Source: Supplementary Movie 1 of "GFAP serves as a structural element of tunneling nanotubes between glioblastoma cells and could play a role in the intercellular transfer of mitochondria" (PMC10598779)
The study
The authors study tunneling nanotubes (TNTs), long thin membrane bridges between distant cells that are not attached to the substrate. They ask what these are built of in human glioblastoma cells, and examine mitochondria in relation to them, with and without cell stress.

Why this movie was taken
It is part of the first, basic description of living cells. U87 MG human glioma cells, with no stress treatment mentioned, were stained with MitoTracker Red CMXRos, which labels mitochondria (red, the only channel). One panel, live time-lapse widefield fluorescence, 20× or 40× objective, apparently an enlarged region. Timing is unclear: the methods say an image every 5–7 s, while the legend describes a series at 5-min intervals. No clock or scale bar is visible in the frames shown.

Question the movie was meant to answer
What do the labelled mitochondria do over time, in the cells and in any thin bridges between them?

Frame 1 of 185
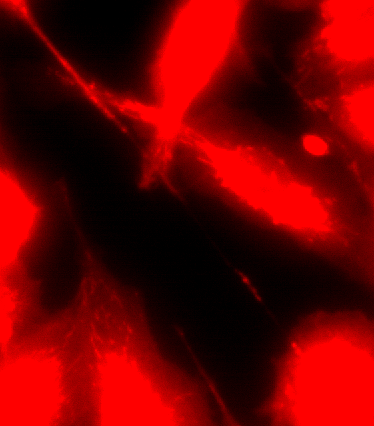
These U87 glioma cells stay connected across cell-free gaps through thin processes, and at least one already holds mitochondria along its length. A faint strand runs from beside the branched arms of the central cell toward the large rounded cell across the gap. A short beaded row partway along it is probably a few small mitochondria or one elongated one, and another bright body sits where the strand nears that cell. A thicker, strongly labelled process comes in from the opposite side and may continue into this strand, so which cell built the bridge is unclear. Another process, from a lower cell, appears to end freely in the gap.

MitoTracker Red CMXRos enters mitochondria according to their membrane potential and then binds protein thiols, so the signal shows organelles that were polarised at loading. The crowded mitochondria of the thick cell bodies saturate the image; single filaments resolve only in flat margins and thin processes.

In other cells, kinesin and dynein carry mitochondria along microtubules, while actin and myosin support shorter movements and anchoring. Whether this bridge contains such tracks, hangs free of the substrate or opens into both cells cannot be seen here. The movie can test whether its mitochondria move, in which direction, and whether any enter a cell.

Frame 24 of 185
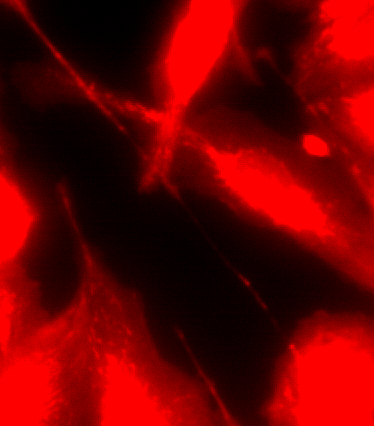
The mitochondria in the bridge are being rearranged rather than carried across it. The beaded row has opened into two bodies: the one nearer the large rounded cell has moved toward it, while its neighbour shifts much less, with a fainter stretch between them. A dim body farther along moves the same way, but the bright one at the rounded cell's margin hardly moves, so no entry is seen. Motors could be pulling separate organelles, one organelle could be stretching or dividing, or this part of the bridge could be sliding.

The strongest movement is in the thick process on the far side of the central cell's arms. Its mitochondria slide together away from the bridge, toward a cell body out of view, while those close to the arms stay put. A process drawing its contents back would do this, and so would coordinated transport.

The bridge can now be followed more continuously from the arms to the rounded cell, partly because focus changed slightly. The upper central cell narrows, and its saturated neck thins until separate mitochondria show in it. Its body may be drawing back or its mitochondria withdrawing, although other cell bodies also fade, so bleaching or defocus may contribute. Such limited movement of cell bodies fits minutes better than hours.

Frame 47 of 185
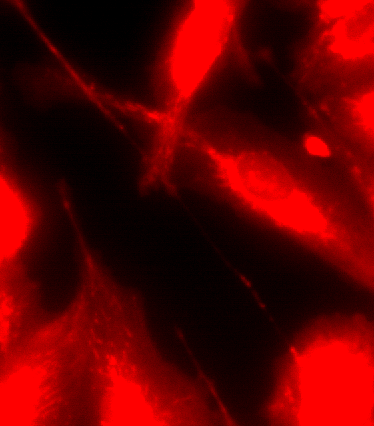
The two mid-bridge mitochondria now hold their places, but a dimmer one between them and the large rounded cell starts back toward the central cell. It reverses its earlier movement while the body at the rounded cell's margin stays there, so there is local shuttling but no entry into a cell. The two bright bodies may be anchored, paused or too tightly held in a narrow tube to move.

In the thick process on the far side of the arms, the train of mitochondria keeps sliding away from the bridge with much the same spacing. The swollen part of that process at the edge of view loses far more signal than other cells do, which suggests that its contents, or the process itself, are withdrawing.

In the spindle-shaped cell an oval, less labelled area steadily emerges amid the crowded mitochondria. This is probably the nucleus, which mitochondria surround but do not enter; the mottled signal within it could come from mitochondria above or below, or from weak dye binding in nucleoli. Because other cell bodies also lose saturation, bleaching probably unmasked it rather than mitochondria moving aside. The same fading accounts for much of the upper central cell's narrowing, although its edge dims more than that of its neighbours, so some withdrawal remains likely.

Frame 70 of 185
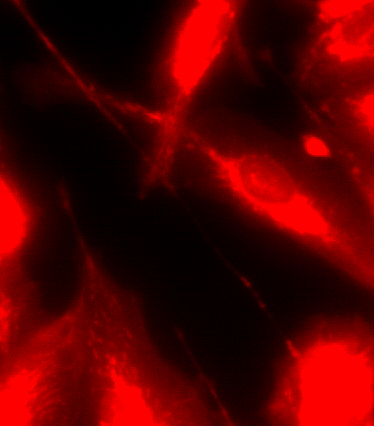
The mitochondrial body where the bridge meets the large rounded cell now reaches a short way outward along the bridge. Its outer tip advances gradually away from the cell while its rear part stays near the margin, so it becomes longer and begins to look two-lobed. A motor could be pulling one end of an anchored mitochondrion, or a second organelle could be following from the cell. Fading of the cell's glare may expose the inner part, but cannot by itself push the tip outward. This weakly suggests the rounded cell can supply mitochondria to the bridge, though no complete exit is seen.

The dim mitochondrion ahead of it also drifts toward the central cell before settling, while the two bright mid-bridge bodies barely move. The bridge's contents therefore do not move as one, although part of it could be sliding.

In the thick process beyond the arms, the mitochondria go on sliding away from the bridge, a little more slowly. Short mitochondria in the flat margin of the lower cell largely keep their arrangement. In the spindle-shaped cell, brighter spots persist inside the clearer oval, supporting a nucleus with dye-binding nucleoli.

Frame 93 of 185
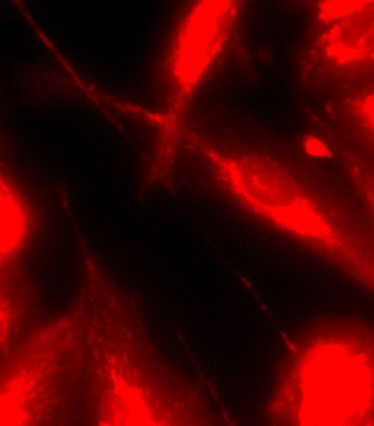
The mitochondrial body at the rounded cell's end of the bridge is still moving outward, and now appears to be travelling rather than only stretching. Its front and rear lobes advance together toward the nearer mid-bridge body, and its brightest part has shifted off the cell margin, leaving a thinner, fainter link behind. That mid-bridge body drifts slightly the other way, toward the rounded cell, so the gap closes from both sides. Opposite movements cannot come from the whole bridge sliding, and bleaching cannot carry the tip forward. This strengthens the idea that the rounded cell supplies mitochondria to the bridge. The faint link could be a stretched tail, a following organelle or just the tube, so a complete exit is not established.

Motors are probably pulling at least some of these organelles separately along tracks that are not labelled. A dim body also becomes visible near the central cell's end of the bridge without travelling there, perhaps by coming into focus.

The central cell's free arm narrows to a thread with a small knob at its tip, as if the arm is withdrawing from a tip that stays attached. Beyond it, mitochondria in the thick process are still sliding away from the bridge, more slowly. In the lower cell's flat margin, short mitochondria mostly keep their arrangement.

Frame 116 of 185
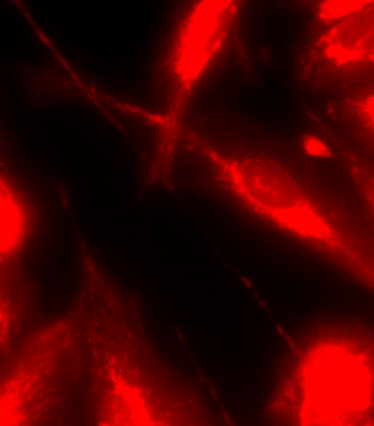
The mitochondria between the middle of the bridge and the rounded cell take a step together toward the central cell. The nearer mid-bridge body, the dim one beyond it and the body that emerged from the rounded cell's end all shift by nearly the same amount shortly before this frame; the emerged body's rear lobe begins to follow, while the far mid-bridge body stays in place. This partly reverses the separation seen early in the movie, so the nearer mid-bridge mitochondrion can move either way along the bridge.

Such a simultaneous, nearly equal step suggests that this part of the bridge slid or shortened and carried its contents, rather than motors pulling each organelle independently. It does not explain the earlier interval, when neighbours moved in opposite directions, so both kinds of movement may occur. The emerged body has also gained ground on its rear lobe, leaving a longer, fainter link to the cell. Complete exit from the rounded cell remains unproven, and nothing has reached the central cell.

In the thick process beyond the arms, the slide away from the bridge is slowing further. Mitochondria in the lower cell's flat margin largely keep their arrangement.

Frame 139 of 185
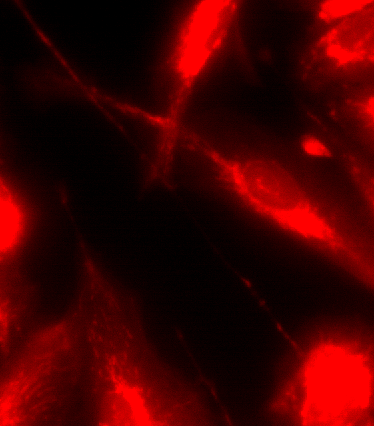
The mitochondria at the front of the bridge movement have slowed almost to a halt, while the rear of the body that came out of the rounded cell begins to go back. Its leading part creeps slightly farther toward the central cell, and the two mid-bridge mitochondria keep nearly the same spacing. Its rear lobe first finishes the outward step, then reverses toward the rounded cell, so the stretch between front and rear lengthens and grows fainter. The earlier movement was therefore a limited excursion rather than the start of steady transport.

Front and rear moving apart could mean one mitochondrion being stretched, or two organelles that travelled together and are now separating. A bridge simply sliding or shortening as a whole would not pull them in opposite directions. Bleaching dims the thin middle stretch but cannot move the rear lobe. The faint link to the rounded cell remains, so separation from it is still unproven.

The slide of mitochondria in the thick process beyond the arms has also nearly stopped. Elsewhere, mitochondria in the lower cell's margin and around the spindle-shaped cell's nucleus largely keep their arrangement.

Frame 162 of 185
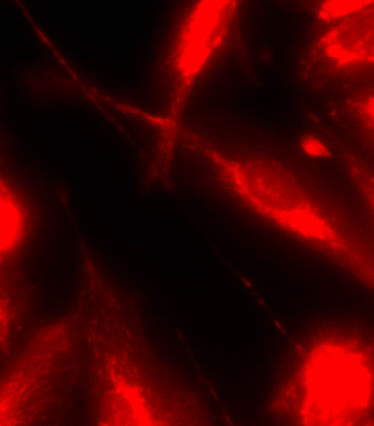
The mitochondrial body that emerged from the rounded cell appears to be coming apart into two. Its front part creeps on toward the central cell and draws up its tail, while its rear part moves back to the rounded cell's margin and rounds into a small spot. The distance between them grows by about half, and the middle of the link becomes very faint.

This could be fission of one stretched mitochondrion, or the parting of two organelles that had travelled in contact. Bleaching could hide a thin connection between them, so fission is not shown. The opposite movements are hard to explain by a whole bridge shortening and carrying its contents; separate motors, or a stretched organelle recoiling toward both ends, would fit better. The retreat also means that not everything leaving the rounded cell stays out.

The mid-bridge mitochondria only creep, the nearer one coming slightly closer to its still neighbour. Mitochondria around the spindle-shaped cell's nucleus keep their arrangement, and none has reached the central cell.

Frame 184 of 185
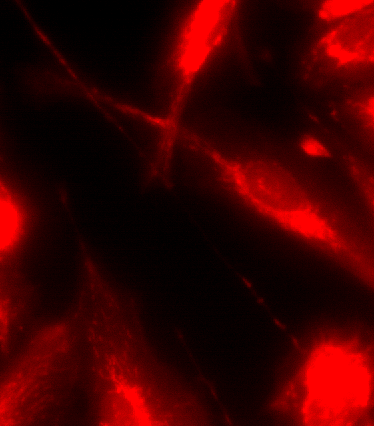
The rear mitochondrial body at the rounded cell's end of the bridge sets out again. It first completes its retreat to the cell margin, then reverses and reaches outward along the bridge as a short, distinct rod, regaining much of the ground it had lost. It is probably the rear part of the body that came out earlier rather than a new arrival, because it can be followed back to it. The front part stops creeping forward and, near the end, slips back slightly, so the two approach each other again. Such independent reversals suit separate motors, or opposing motors on each organelle, better than a sliding bridge alone. A faint link persists at the rear body's base, so full exit is unproven.

The strand now runs in a straight line past the tips of the central cell's arms into the thick process on the far side. The bridge may therefore connect the rounded cell with a more distant cell and only cross the central one.

Over the movie, bridge mitochondria made slow, uneven, reversible movements, but none was seen completing a transfer between cells.

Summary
The U87 glioma cells keep a thin process stretched across a cell-free gap, and a few mitochondria shuttle within it while most stay crowded in the cell bodies. Time is given by frame, because 184 images (the last frame is blank) could span about 15–21 minutes (5–7 s intervals) or 15 hours (5-min intervals). The shorter span fits better: if the spindle-shaped cell's nucleus is about 20 µm long, the fastest bridge body averages roughly 10 nm/s, near the 16–18 nm/s reported in other nanotubes [PMC13578765, PMC5833423]; 5-min intervals would make it some fifty times slower. By frame 24 the mid-bridge row had opened into two bodies. From about frame 50 a body at the rounded cell's end moved outward in two lobes. Around frames 108–122 several bridge mitochondria stepped together toward the central cell. The rear lobe then returned to the rounded cell (about frames 128–172) and set out again by frame 184. Meanwhile mitochondria in the thick process beyond the arms slid away from the bridge, fastest at first. Motors on unlabelled tracks, a sliding bridge or both could drive these movements. Fading, probably bleaching, explains much of the change in the cell bodies.

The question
Partly answered. Mitochondria lie inside a thin bridge and move slowly, unevenly and in both directions. The nearer mid-bridge body separates from its neighbour (frames 1–24), then partly returns (about frames 100–184). A dim body reverses direction between frames 24 and 64. A body at the rounded cell's margin advances toward the central cell (frames 47–172), while its rear part goes out, back and out again. This suggests that the rounded cell can supply mitochondria, but no complete exit, entry or transfer is seen. The largest coordinated movement is in the thick process beyond the arms, and a few mitochondria along another thin strand, beyond the spindle-shaped cell, also slide slowly. In the lower cell's flat margin mitochondria largely keep their arrangement; saturation hides most of those in the cell bodies. The movie cannot show whether the bridge hangs free of the substrate, is open at both ends, or what moves its mitochondria.

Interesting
1. Bridge mitochondria sometimes move together by nearly equal amounts (frames 108–122) and sometimes in opposite directions (frames 75–98 and 128–172). The bridge may slide as a unit while motors also act on single organelles. The movements are fairly secure, the causes are not. Marks bleached on a labelled bridge membrane, followed alongside mitochondria before and after inhibiting kinesin, dynein or myosin, would help separate these.

2. The body leaving the rounded cell has two lobes that travel together, part after about frame 128, and then move independently. This could be fission of one long mitochondrion or two organelles separating. The parting is clear, but bleaching could hide a thin connection. Photoactivating mitochondria only in the rounded cell, with an outer-membrane marker, would show their origin and any fission.

3. The bridge lines up with the thick process beyond the central cell's arms, where a train of mitochondria slides away by about two-fifths of a nucleus length and gradually stops. The process may be drawing back and relaxing, or transport may be failing under illumination, since MitoTracker Red CMXRos can act as a photosensitiser [PMC6009383]. Confidence is high for the slide and the alignment, low for continuity and cause. Lower light doses, with three-dimensional membrane imaging and then electron microscopy, would test these.

